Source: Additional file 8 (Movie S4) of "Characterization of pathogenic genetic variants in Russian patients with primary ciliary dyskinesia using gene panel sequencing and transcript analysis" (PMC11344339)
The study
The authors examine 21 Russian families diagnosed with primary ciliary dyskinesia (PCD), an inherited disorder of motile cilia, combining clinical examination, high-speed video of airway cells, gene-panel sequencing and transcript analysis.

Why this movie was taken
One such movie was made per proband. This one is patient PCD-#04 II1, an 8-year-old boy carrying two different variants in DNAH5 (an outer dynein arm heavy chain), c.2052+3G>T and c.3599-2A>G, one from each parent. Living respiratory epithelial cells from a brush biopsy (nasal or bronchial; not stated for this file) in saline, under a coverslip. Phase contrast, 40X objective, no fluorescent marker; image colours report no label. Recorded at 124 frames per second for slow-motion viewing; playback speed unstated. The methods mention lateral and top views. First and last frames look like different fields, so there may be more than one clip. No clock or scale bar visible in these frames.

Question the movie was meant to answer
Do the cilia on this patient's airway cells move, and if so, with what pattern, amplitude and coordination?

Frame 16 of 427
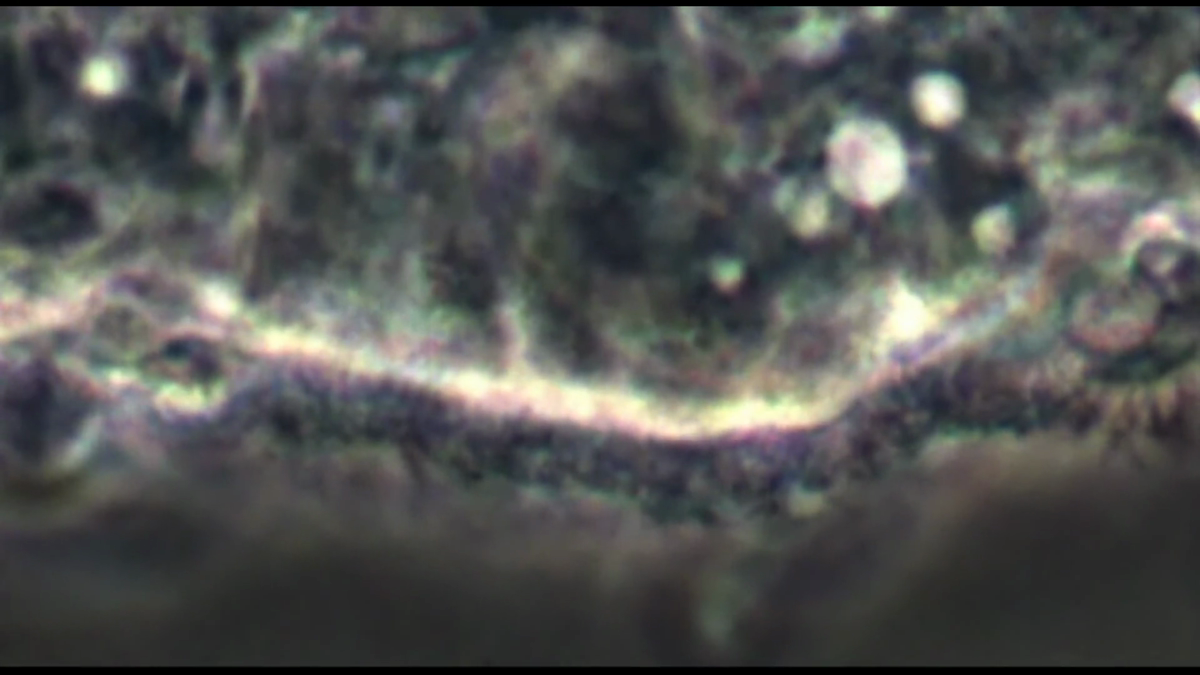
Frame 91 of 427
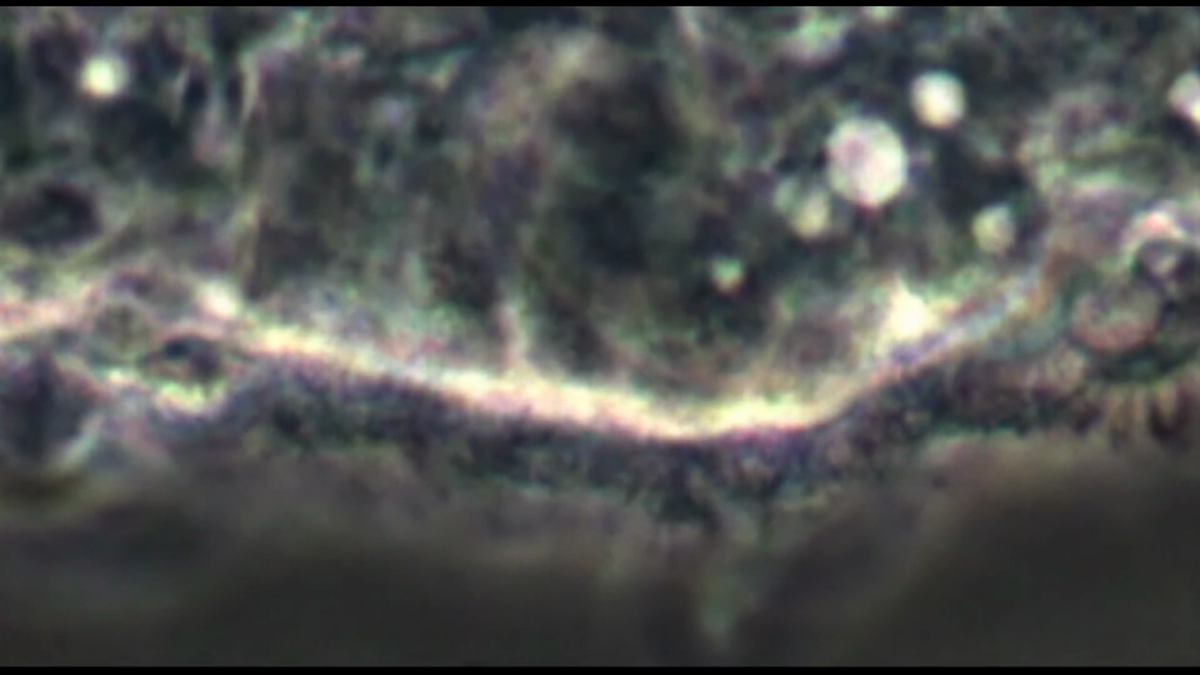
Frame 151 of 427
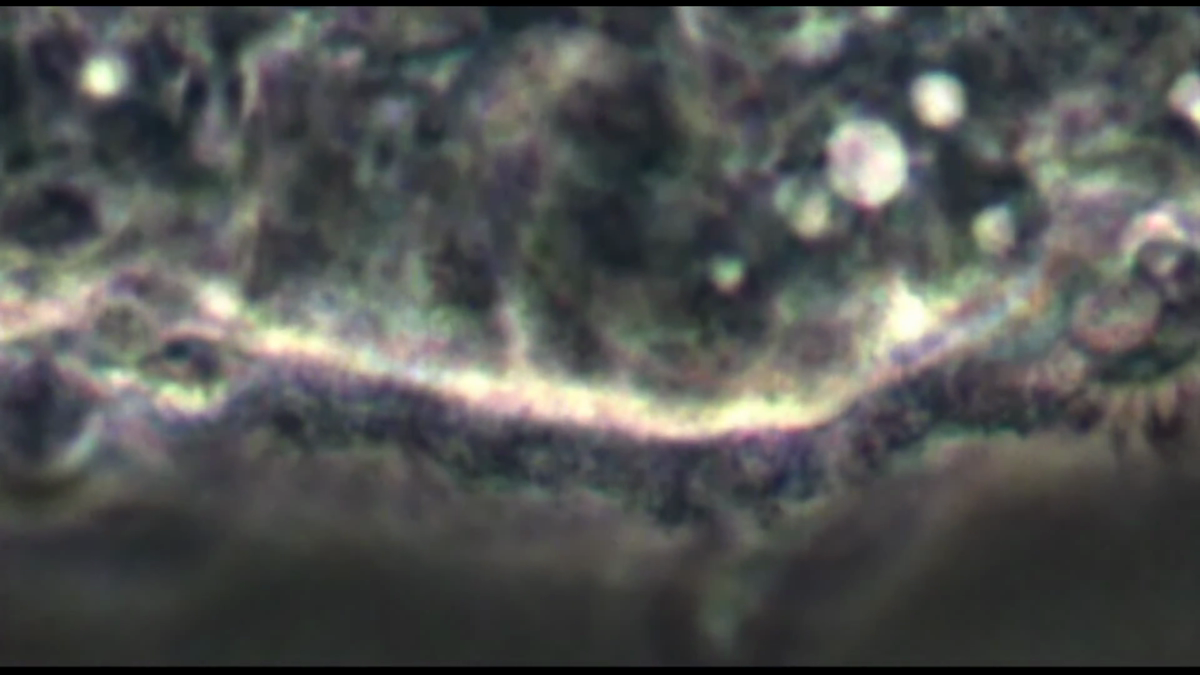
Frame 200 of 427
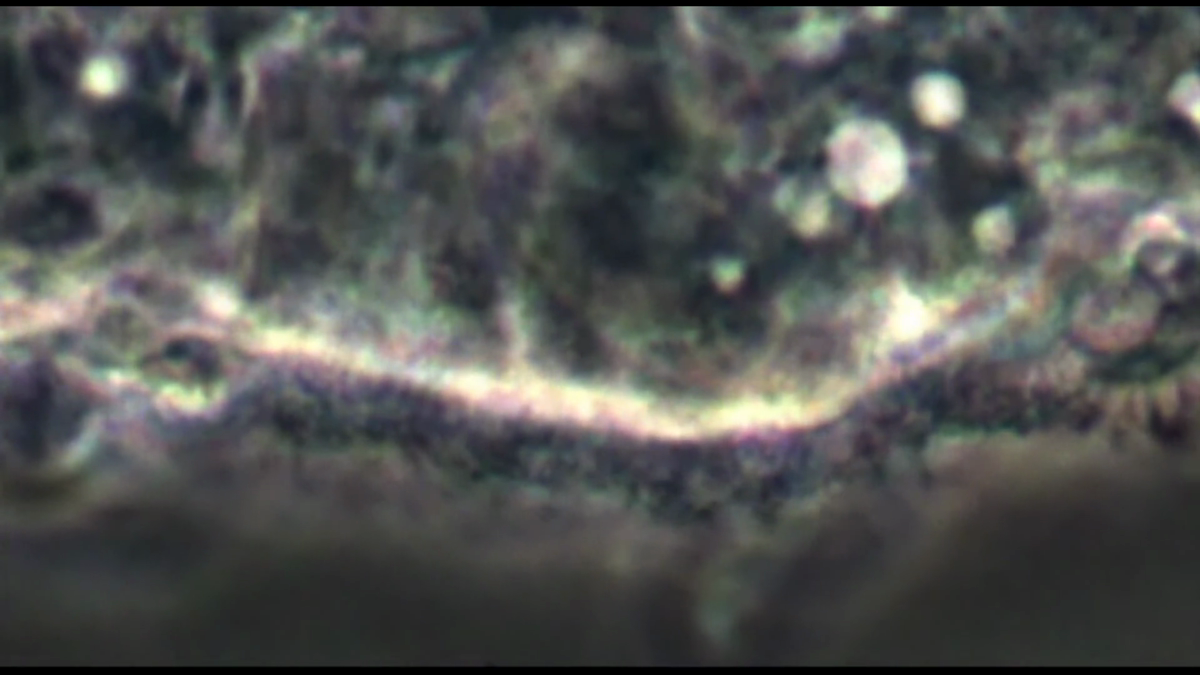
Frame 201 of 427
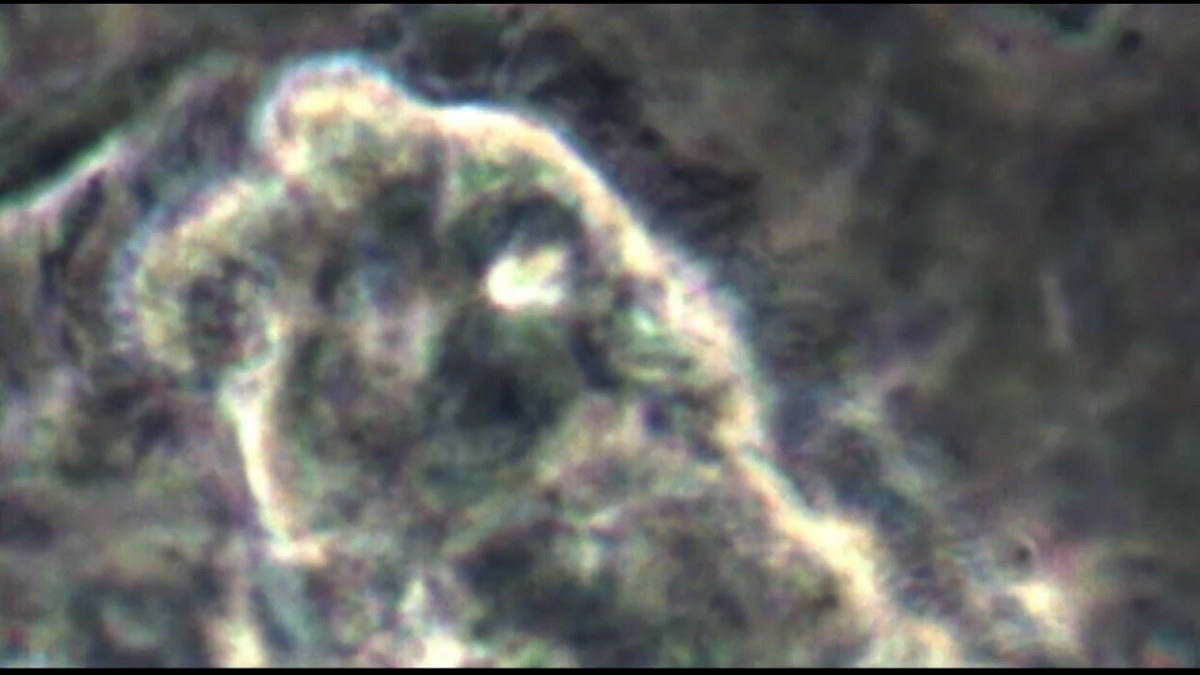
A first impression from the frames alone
A small group of cilia keeps up a slow, repeating beat while most of the same fringe stays still. Seen: tips at one place swing outward about four times (near frames 40, 94, 137 and 181), 43 to 54 frames apart, while cell bodies and most of the fringe hold position. If movie frames match camera frames, this is about 2.3 to 2.9 per second. Known: outer dynein arms supply most of the beat frequency, and DNAH5 loss usually leaves cilia immotile or flickering. Inference: these axonemes keep an oscillator that most neighbours lack or cannot express, either from inner arms or from a little normal DNAH5. The c.2052+3G>T variant lies outside the invariant splice dinucleotide, so it could plausibly leak some normal transcript, unlike c.3599-2A>G. A patchy beat would then reflect uneven residual protein between cells or cilia.

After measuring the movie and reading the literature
Cilia twitch irregularly, most strongly at a bend
In this boy's airway cells, cilia bend and flick at irregular times, most strongly where the cell edge bends but also at a few other places, and his doctors had already described such stiff, disordered movement.

Some of what would decide this cannot be tested here: no filmed cell was stained, there is no fixed-cell control, and the clip lasts 199 frames. My rhythm test also has little power for a weak slow beat.

The first reader saw one tuft at the bend beating slowly while the rest stayed still. The motion is real. Ciliary tips change brightness seven to eight times more than the cell body, in a field drifting about 0.3 px. The reader was also right that strong motion gathers at the bend. Against a contrast-matched control, 40-85% of pixels move strongly in all 6 bend segments, but 0-38% in the other 10. Only 28% of the whole fringe moves strongly.

The bend is not alone, however. Two of the 10 other segments also pass the strong-motion cut, and 65% of all fringe pixels exceed the control's 1% limit. A group on the straight stretch flicks near frames 7, 25, 66, 112, 138 and 183.

The repeating beat is weak. The bend darkens at 3 of the 4 claimed times, and its autocorrelation at the claimed interval is 0.02-0.13. Intervals vary widely at the 8 sites with enough events. Thirty percent of similarly spaced event sets placed elsewhere in time fit as well. Small clusters do pass a red-noise test, one at 2.5-3.1 Hz, so brief unstable cycles remain possible. The same test passes at 30-74% of active sites in 3 of 5 other DNAH5 movies, against 5.5% here.

The source paper already describes these cilia as mostly immotile or stiff and disordered. Figure 1D shows DNAH5 in a band at the ciliary base of one cell from this patient. That fits feeble strokes but does not show their cause.

The genetic argument needs correction. The reader supposed c.2052+3G>T leaks normal transcript, unlike c.3599-2A>G. The paper shows the first causes out-of-frame exon skipping, and the second inserts 18 bases in frame with no stop. Residual DNAH5 could therefore come from the second allele. The normal-size exon-14 band is expected from that allele. Leak is neither shown nor excluded.

Slow partial motion in DNAH5 disease is known: one patient averaged 0.66 Hz, with 37.5% of the partially immotile type.

Verdict: residual dyskinesia already in the source paper. Only the irregular timing and the count along the edge are added, of modest value.

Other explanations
1. A true local slow oscillator at the bend: about 12%. For: strong motion is concentrated there, 3 of 4 claimed dark excursions, a 6-sample cluster at 2.5-3.1 Hz, low test power. Against: no fourth event, low autocorrelation, irregular intervals, moving groups elsewhere.
2. Passive movement (thermal, fluid, mucus tug): about 9%. For: red-noise-like slow spectra, no common timing. Against: sharp flicks at separate sites with bodies fixed. Not excluded without a fixed control.
3. Drift, focus or compression: about 1%. A contrast-matched body control leaves 65% of fringe pixels above its 99th percentile. Frame differences have a roughly 5-frame cadence.
4. Molecular cause, leak of normal transcript from c.2052+3G>T: cannot tell (separate from 1-3, no share given). The reader's contrast with c.3599-2A>G is not supported: that allele gives an in-frame 18-bp insertion, 6 residues (paper; no stop on translation), whereas exon-14 skipping is out of frame. The 472-bp 'WT' exon-14 band is expected from the c.3599-2A>G allele and so does not show leak. The +3 allele's exon-23/24 region, and any WT exon-23/24 sequence, could come from transcripts of the +3 allele, so leak is not excluded either.

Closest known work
PMC11344339 (source, opened; nearest): this very movie described as mostly immotile or stiff disordered cilia. Same phenomenon. Left as new: only the spatial count and irregular intervals.
PMC13598022 (opened; nearest elsewhere): DNAH5 compound heterozygote, mean 0.66 Hz (range 0-5.8), 62.5% immotile and 37.5% partially immotile type; brother 0.51 Hz; reduced DNAH5. Same slow partial motion; differs in variants and gives no interval timing in the passages read.
PMC12310455 (opened): truncating DNAH5 patients with immotile cilia; in one, DNAH5 was missing from about half of imaged cells and proximally reduced in the rest. Shows cell-to-cell variation, no matched motion.
PMC2650261 (opened): DNAI1-deficient cultures, mosaic beating after gene transfer. Different gene and cause.
PMC13256310 (abstract only): homozygous DNAH5 intronic deletion, total immotility.

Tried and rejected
Drift, focus, duplicates. First event threshold, relative to each site's own noise: rejected because the still body gave 5 events; replaced by an absolute body threshold. My first statement that the bend differs only in degree, based on an unmatched noise limit, was narrowed after contrast-matched counts. Regular versus irregular combs: irregular scored lower (median 3.6 against 6.0), which on its face favours regular timing, but window sizes differ, so I relied only on same-spacing combs. Uncorrected cross-movie spectra dropped for drift. The 18-19 Hz hits in #05 clip 2 were not followed up. Alternative combs at shifted times gave higher scores than the reader's at some shifts.

